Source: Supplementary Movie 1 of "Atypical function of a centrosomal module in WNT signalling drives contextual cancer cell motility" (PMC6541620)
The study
The authors grow human breast cancer cells in medium conditioned by L cell fibroblasts (active-conditioned medium, ACM, which contains secreted exosomes). They test whether centrosomes, microtubules, actin and particular centrosomal proteins play a part in how the cells behave.

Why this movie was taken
It shows the basic assay, without inhibitors or gene knockdown. MDA-MB-231 cells are seeded very sparsely and filmed by phase contrast (20x objective), with no fluorescent marker. Left panel: control medium (DMEM). Right panel: ACM. Both are mixed 1:1 with RPMI containing serum. In this assay the centre of each nucleus is traced by hand; the coloured dots and lines appear to be these tracks, one colour per cell. Frames are 10 min apart, with the printed clock running from 0 to 960 min (16 h). Scale bar 50 µm. The paper does not say exactly how long after adding the medium 0 min is.

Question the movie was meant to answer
Do the shape, edges and movement of the cells differ between control medium and ACM, and if so how?

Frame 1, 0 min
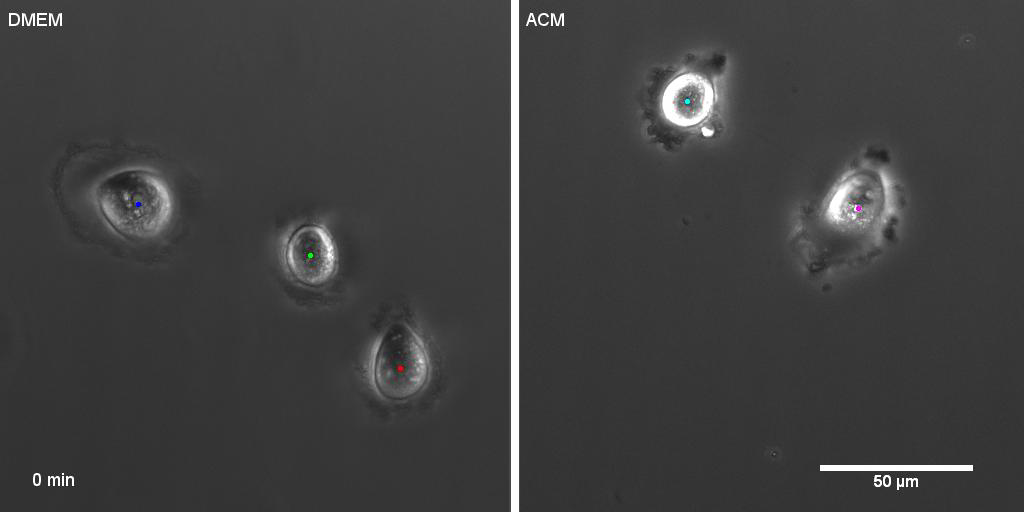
These are single human breast cancer cells of a mesenchymal, invasive type, seeded so sparsely that each must break symmetry without pushing on neighbours. Such cells normally crawl by polymerising branched actin into thin lamellipodia, gripping the substrate through integrins and pulling the body and nucleus forward with actomyosin, while microtubules and the centrosome help bias where protrusion persists. The experiment asks whether fibroblast-secreted factors change this cycle. In other work, fibroblast exosomes increase protrusion and motility in these cells through WNT–planar cell polarity signalling.

At the start, all five cells are attached, with a thick central body and a thin margin. In control medium, the cells are ringed by faint, mostly smooth lamellae; one has spread a broad fan to one side, about 15 µm beyond its body. In ACM, the margins already look more ragged, with phase-dark patches that are probably thicker ruffles or small protrusions. One ACM cell has a wide lamella on one side; the other has a round, very bright body, so it is thick and poorly flattened, either still spreading or possibly rounding for mitosis. The bright knob beside it could be a bleb or debris. Five cells in one frame cannot establish a treatment effect, and movement cannot yet be judged.

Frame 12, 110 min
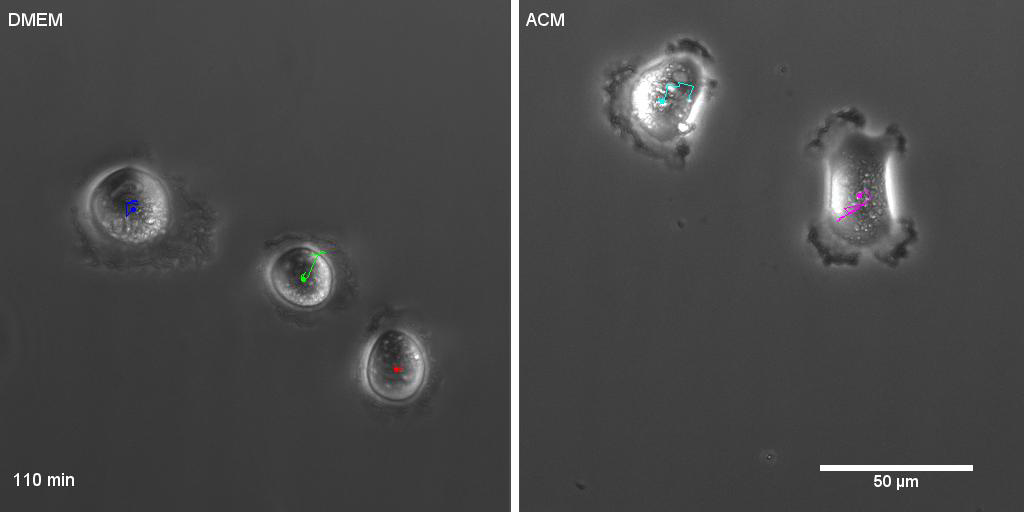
The two ACM cells are confining their actin-driven protrusion to separate parts of the edge, while the control cells mostly extend and withdraw broader, fainter lamellae. One ACM cell withdraws its wide lamella by 40 min and stretches between opposing ruffled ends. Its smooth, inward-curved flanks suggest cortical actomyosin tension, with adhesions probably anchoring the ends. Probably because these ends pull against each other, its nucleus shuttles back and forth over some 40 µm of path, yet ends only about 4 µm from its start.

The rounded ACM cell partly flattens at 50 min, rounds up again at 60, then flattens by 70, with ragged edges beside one taut, quiet side. It did not divide, so mitotic rounding now looks unlikely; cortical tension and spreading are probably still competing.

Among controls, one cell loses its fan by 20 min and later spreads another on the opposite side, moving little. A second throws out a lamella with dense ruffles at 10 min, loses most of it by 30–40, rounds, shifts about 8 µm and partly respreads, so dense ruffling is not exclusive to ACM. The third barely moves. Edge organisation thus differs between these few cells, but net travel does not yet.

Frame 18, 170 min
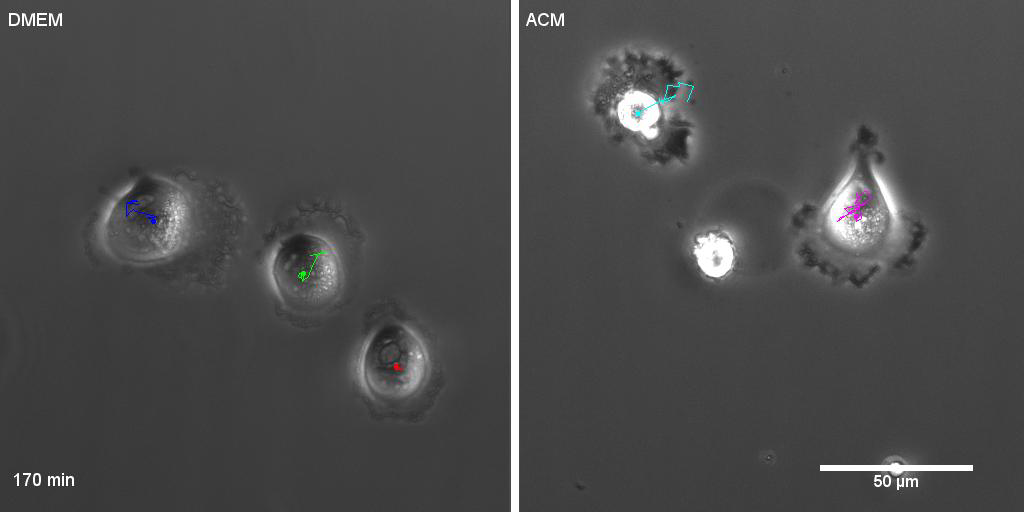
The ACM cells are breaking their front–rear stalemate, largely through strong contraction. In the elongated cell, one ruffled end widens while the other narrows from 140 min. By 150 min the body has contracted into a bright mound, leaving a teardrop with a broad, ragged front and a thin tail. The tail tip is still ruffled and probably adherent, which may be why the nucleus has advanced only about 5 µm.

Its neighbour rounds by 140 min, flattens by 150 and rounds again, while its ruffled lamella stays spread. From 140 min its nucleus moves steadily about 13 µm toward this lamella, so cycles of cortical actomyosin tension probably accompany traction. The knob travels with the body, so it is attached.

Control cells protrude without such rounding. One shifts about 8 µm into its fan, mostly between 120 and 130 min, then stalls; the others broaden their rims nearly in place.

The untracked, lobed bright body crossing the ACM field, possibly a detached cell, drifts alongside a smaller particle without lamellae, suggesting flow rather than crawling.

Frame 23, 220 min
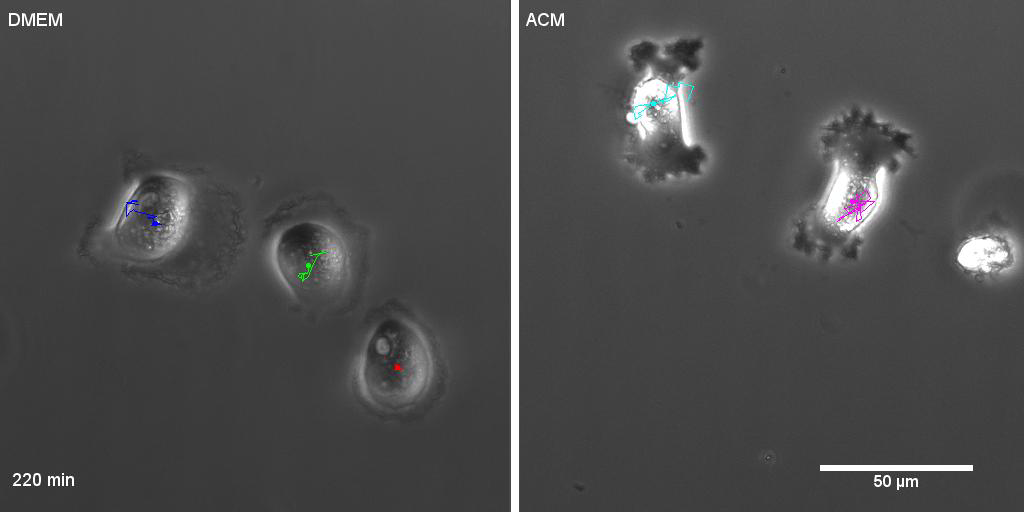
The ACM cells are switching polarity without keeping the ground they gain. The teardrop cell did not settle its front–rear contest as I suggested earlier. By 180 min its broad front has pulled in at the middle, leaving ruffled corners, while its adherent tail tip restarts protrusion. After a three-cornered tug-of-war, one corner collapses by 210 min, and by 220 the former tail is the wider lamella. The drifting body came right up to the front at 180 min, so contact may have triggered the withdrawal, though spontaneous competition for actin regulators is equally plausible.

Its neighbour reflattens, and its broad lamella breaks up between 190 and 220 min, leaving two opposing ruffled poles joined by taut flanks. Its nucleus reaches about 18 µm from its start by 190 min, farther than any control nucleus (at most about 10 µm), then stalls and moves back about 6 µm after 210. Cortical tension between adhesions probably keeps both cells stretched.

Control cells remodel their faint rims while their nuclei barely move. ACM is so far associated with confined, rapidly switching protrusion; one nucleus has ranged farther than the controls, but not persistently.

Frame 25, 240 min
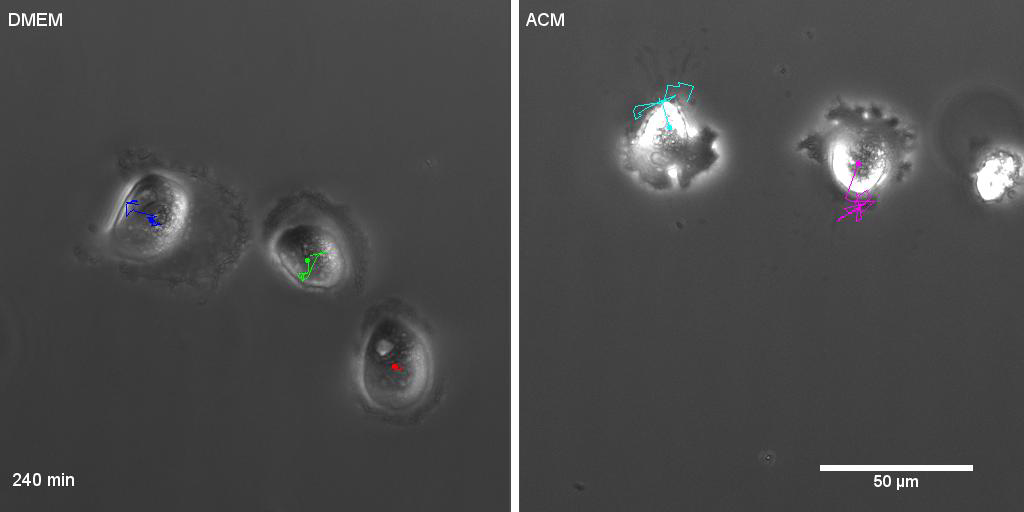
Both ACM cells break their two-ended tug-of-war by releasing one pole, turning stored tension into sudden movement. In the cell that had reversed polarity, the weaker pole shrinks to two small ruffled patches by 230 min. By 240 min it is gone and the body has recoiled into the former tail's broad lamella, carrying the nucleus about 13 µm. Its neighbour lets go of one pole in the same 10 min, leaving thin strands behind, probably retraction fibres still adhering to the substrate. Its nucleus jumps about 9 µm toward the surviving lamella. Adhesions at the losing pole probably failed under actomyosin pull, perhaps after weakening as protrusion there declined. The cells move in roughly opposite directions, which argues against drift.

One control cell withdraws its rim at 230 min and respreads by 240, but control nuclei barely move. Confined opposing protrusions in ACM can therefore power rapid steps once one yields; whether these steps persist is still open.

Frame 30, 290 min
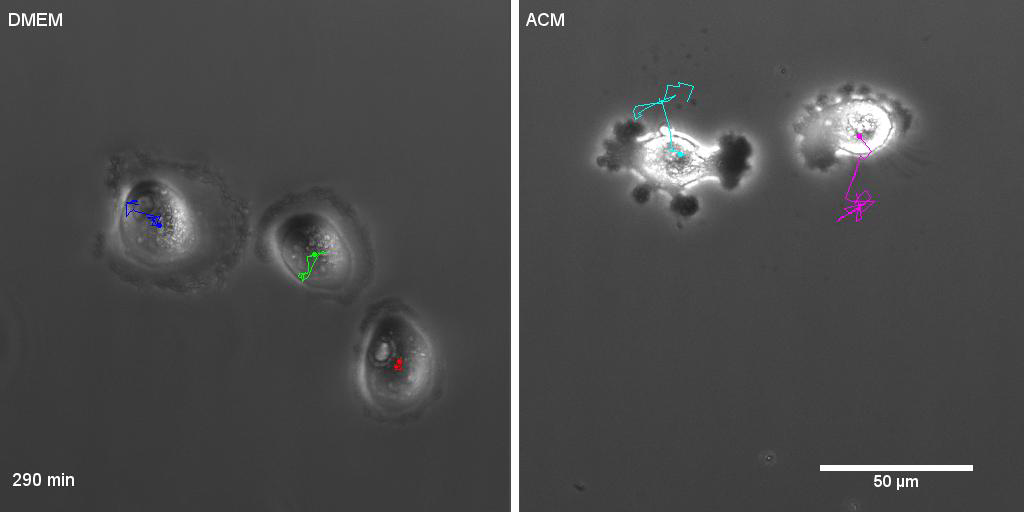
The two ACM cells now differ in how they distribute protrusion, and only one keeps travelling. That cell holds a broad, ruffled crescent ahead of its nucleus. Its rear briefly restarts a ruffled protrusion at 250 min but withdraws it by 260, so the established front probably outcompetes it for actin regulators, with rear contraction helping. By 280 min the crescent has split toward both flanks. One flank then collapses, leaving faint retraction fibres, and the nucleus moves about 6 µm in 10 min, ending roughly 9 µm further along its earlier direction.

Its neighbour's nucleus finishes its recoil by 250 min with a further 8 µm or so, then nearly stalls. Its lamella breaks into several dense ruffled lobes separated by inward-curved, taut edges, and two opposing lobes dominate by 290 min. Adhesions under these lobes probably balance actomyosin pull, restoring the stalemate.

Control cells keep faint, nearly continuous rims, and their nuclei shift only a few micrometres. A persistent front, rather than vigorous ruffling alone, therefore seems to sustain travel here.

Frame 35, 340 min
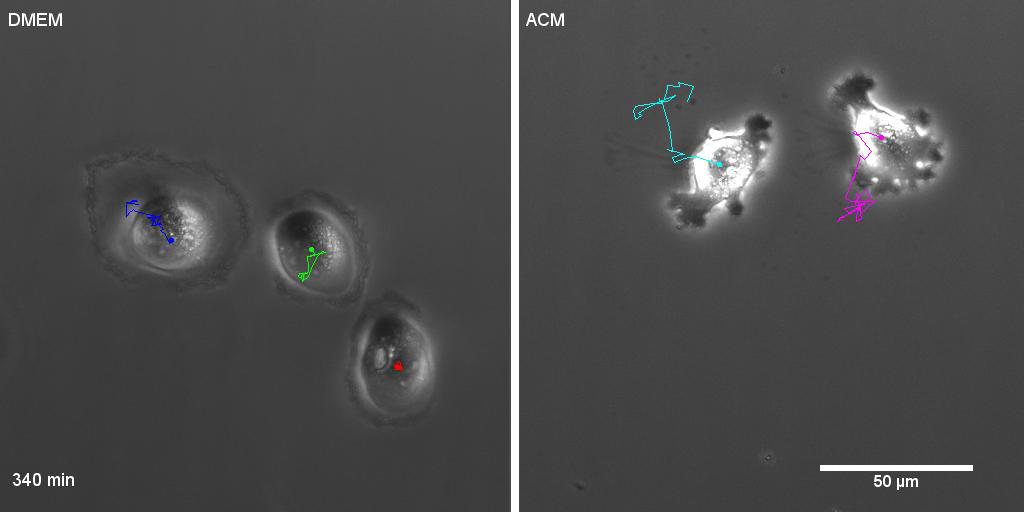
The ACM cells again turn contested adhesion into sudden steps, and the cell I described as a persistent traveller loses its direction. Ruffled protrusions spread around its opposite flanks, and its nucleus stalls through 320 min. One flank then collapses by 330 min, leaving thin retraction fibres, and the nucleus turns roughly perpendicular to its earlier path, advancing about 8 µm toward the remaining lamella by 340 min.

In its neighbour, one dense pole broadens into a multi-lobed front while the opposite pole is drawn into a thin, still-ruffled tail by 330 min. By 340 min the tail has released, leaving fibres, and the nucleus jumps about 8 µm forward. Front traction and actomyosin contraction probably overcame the tail adhesions. New opposing ruffled ends already lie across this direction, threatening another stalemate.

One control nucleus shifts about 6 µm while its rim widens mostly on the opposite side, suggesting nuclear repositioning rather than whole-cell crawling; the other two barely move.

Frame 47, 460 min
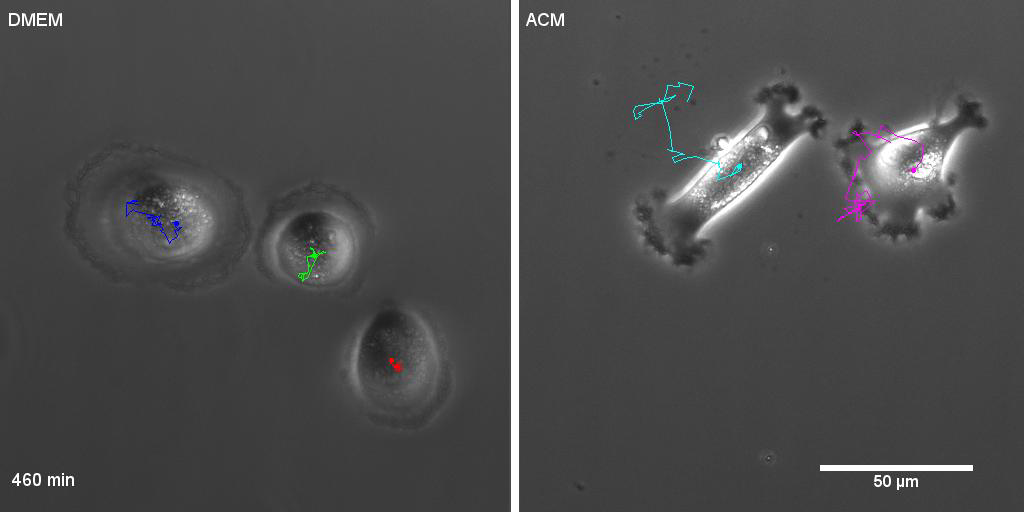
The two ACM cells now take opposite outcomes from the same opposing-protrusion state. One locks into the stalemate its paired poles threatened: both ruffled ends advance, stretching it from about 40 to 70 µm, while its nucleus shuttles and ends only about 6 µm away. Adhesions at both ends probably balance actomyosin pull along its straight, taut flanks.

Its neighbour rounds by 360 min with lamellae still spread, then flattens. At 380 min the two cells' lamellae meet or nearly meet, and by 390 the neighbour's facing lamella has narrowed into a taut arm that still reaches the other cell. By 400 min it has let go, leaving retraction fibres, and the nucleus moves about 15 µm away between 380 and 420. Contact inhibition of locomotion is possible, but the stretched cell keeps its pole, and similar collapses occurred without contact. The neighbour then regrows ruffles toward it, and its nucleus turns and moves about 7 µm between 440 and 460 min, so any repulsion is brief.

Control cells remodel broad, faint rims, their nuclei shifting about 6 µm or less.

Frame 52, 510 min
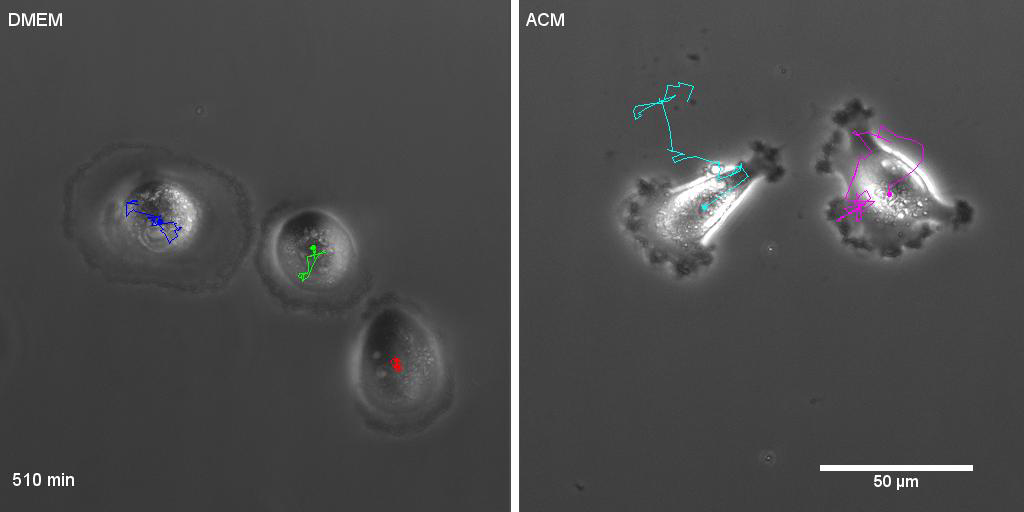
The stretched ACM cell ends its stalemate by giving up the pole that reached its neighbour. That pole narrows toward the neighbour at 470 min and meets its ruffles by 480–490. By 500 it has torn free, shortening the cell from about 80 to 55 µm, and a thin retraction fibre remains. Actomyosin tension probably drove the recoil into the opposite lamella, now a broad ruffled fan. The nuclear trace follows about 18 µm by 510, lagging the visible body. Contact inhibition of locomotion is more plausible this time, but overstretched adhesions could fail alone, and the pole is already ruffling again.

The neighbour does not recoil. It loses its outward pole by 470 min, briefly thickens, then flattens behind a taut edge, its nucleus moving about 11 µm, mostly before 490. Its facing ruffles persist after contact, so any repulsion was one-sided.

The largest control nucleus drifts back about 5 µm inside a rim that stays spread, which suggests repositioning rather than crawling; the other two barely move. Two control rims expand until they nearly meet, without visible withdrawal.

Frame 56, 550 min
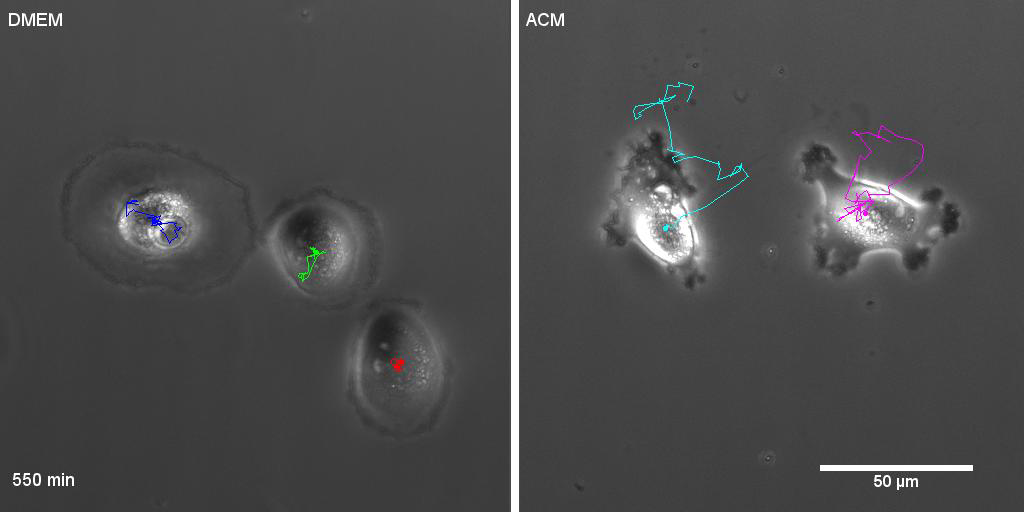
The left ACM cell converts its second pole release into a reset of polarity. The pole that had begun ruffling again after contact is gone by 520 min; the cell recoils into a compact, thick body, and its nucleus moves about 8 µm, then slows. By 530 min it starts protruding roughly at right angles to its former axis. By 550 this is a broad ruffled front opposite a small ruffled tail, but the nucleus has stalled. The loss of tension probably freed actin regulators for a new site, so the recoil does not become persistent crawling.

Its neighbour keeps several competing ends: its broad ruffled edge breaks into lobes separated by inward-curved, taut margins. Between 540 and 550 min one pole collapses, the taut edge swings onto a retained lobe, and the nucleus drifts back, about 10 µm overall, into its earlier tangled path.

In control medium, the middle cell widens its rim away from its larger neighbour while the two rims appear to touch, but its nucleus moves only about 2 µm.

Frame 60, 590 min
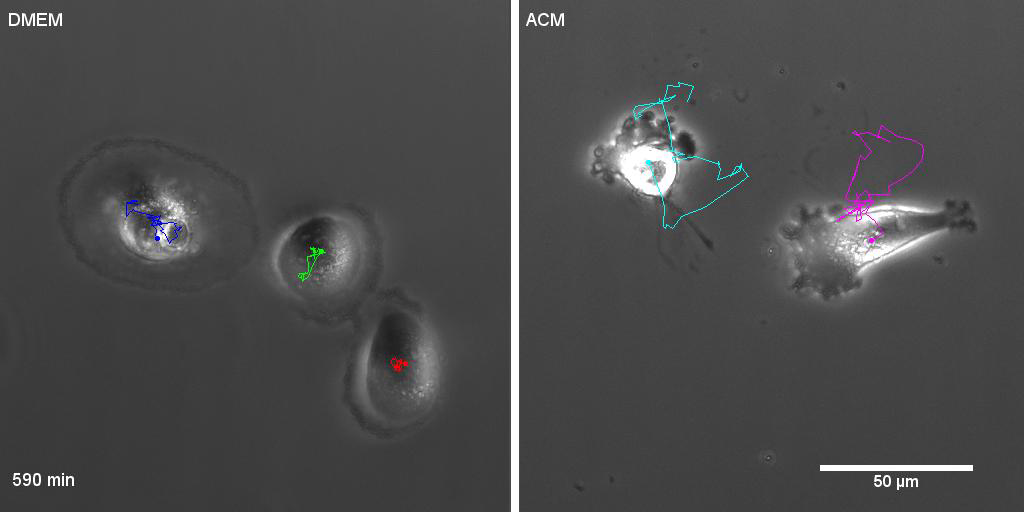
Both ACM cells again turn opposing adhesions into movement by releasing a pole. In the left cell, the small tail does not yield at first: it grows into a second ruffled lamella by 570–580 min, stretching the cell along a taut flank. The nucleus already advances about 10 µm toward the older front from 560 to 580. By 590 the tail has torn free, leaving retraction fibres; the body recoils into a thick mound behind the retained ruffles, and the nucleus jumps about 12 µm more. Actomyosin contraction probably drives this rounding, though mitotic rounding cannot yet be excluded.

Its neighbour narrows its outward side into a tail with a ruffled tip by 570. By 580 one of its two facing lobes has collapsed, leaving fibres, and the other broadens into a ruffled front by 590. Its nucleus ends about 9 µm away, turning toward that front only in the last 10 min. Neither collapse followed visible contact, so contact is not required.

In control medium, the middle cell's rim meets the third cell's from about 570 min and stays joined to it, while a gap opens toward the larger neighbour at 590. One control nucleus shifts about 5 µm, the others barely move.

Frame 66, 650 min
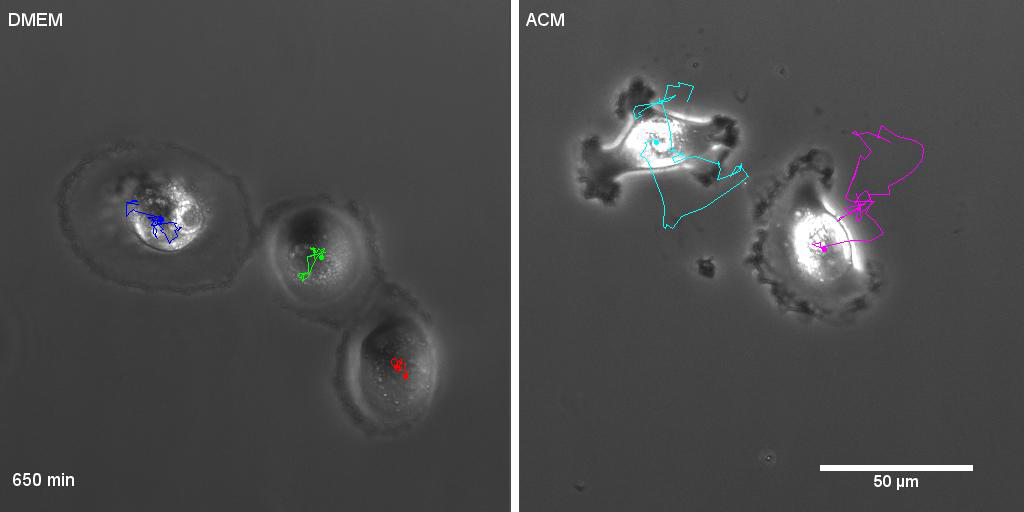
The ACM cells now show that releasing a pole gives a burst of movement, while what the edge builds next decides whether it continues. The right-hand cell's nucleus already advances about 6 µm before its narrowed tail tears free between 600 and 610 min, leaving retraction fibres. The body then recoils into the front, adding about 10 µm by 620. Instead of forming a compact front, ruffling spreads into a crescent around most of the cell, opposite one taut, quiet edge. Its nucleus stalls and slips back slightly, probably because traction is now spread over too wide an arc.

The left cell stays thick while ruffles regrow. A protrusion where its tail was released fails by 620, and the lobes separate into three corners joined by taut margins by 650. Its nucleus creeps about 7 µm. It flattens without dividing, so mitotic rounding is now unlikely.

In control medium, the middle cell touches its larger neighbour only intermittently: the rims meet at 610 min, part by 620 as the middle cell's facing edge pulls back to a thick border, and touch again by 650. Its rim stays joined to the third cell throughout. Control nuclei shift only a few micrometres.

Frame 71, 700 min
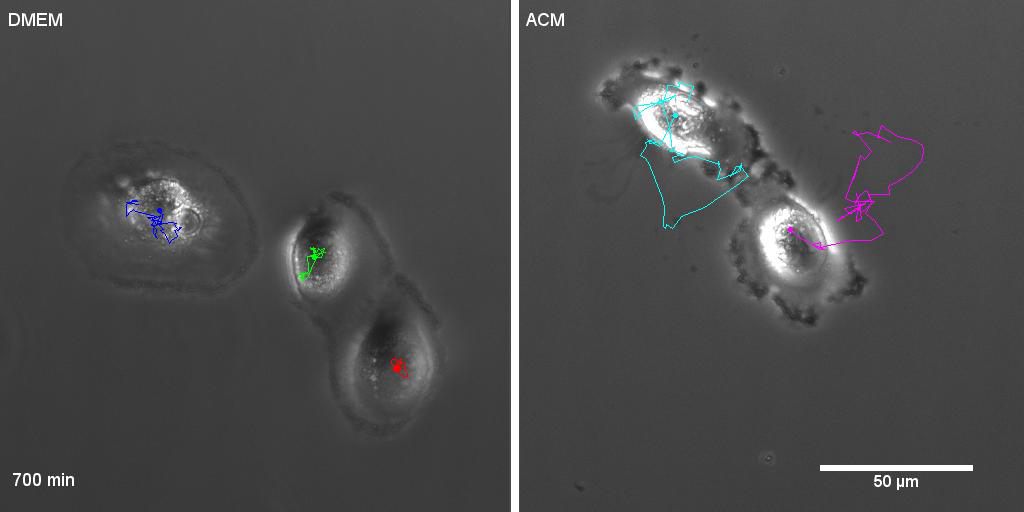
Both ACM cells convert another lost anchor into movement, and they now approach each other. In the right-hand cell, the lower side of the crescent buckles into taut, inward-curved edges by 670 min. One tail-like corner lets go by 680, leaving faint fibres. From 660 to 690 min its nucleus moves about 11 µm toward the remaining ruffles, so narrowing the crescent probably refocused traction. The left cell widens its neighbour-facing corner while its nucleus shuttles, and this front meets the neighbour's ruffles by about 690. Its outer pole releases between 690 and 700 min, and the nucleus jumps about 11 µm, mostly sideways rather than toward the neighbour. Neither cell has visibly recoiled yet.

In control medium, the middle cell again withdraws from its larger neighbour: by 690 min that side has retracted to a thick, taut edge, while its opposite rim widens alongside the third cell, to which it is joined. Contact inhibition is possible, but the two rims had touched and parted repeatedly since about 550, and traction or adhesion on the third cell could equally draw the cell away. Its nucleus hardly moves, so repolarising its rim has not yet produced travel.

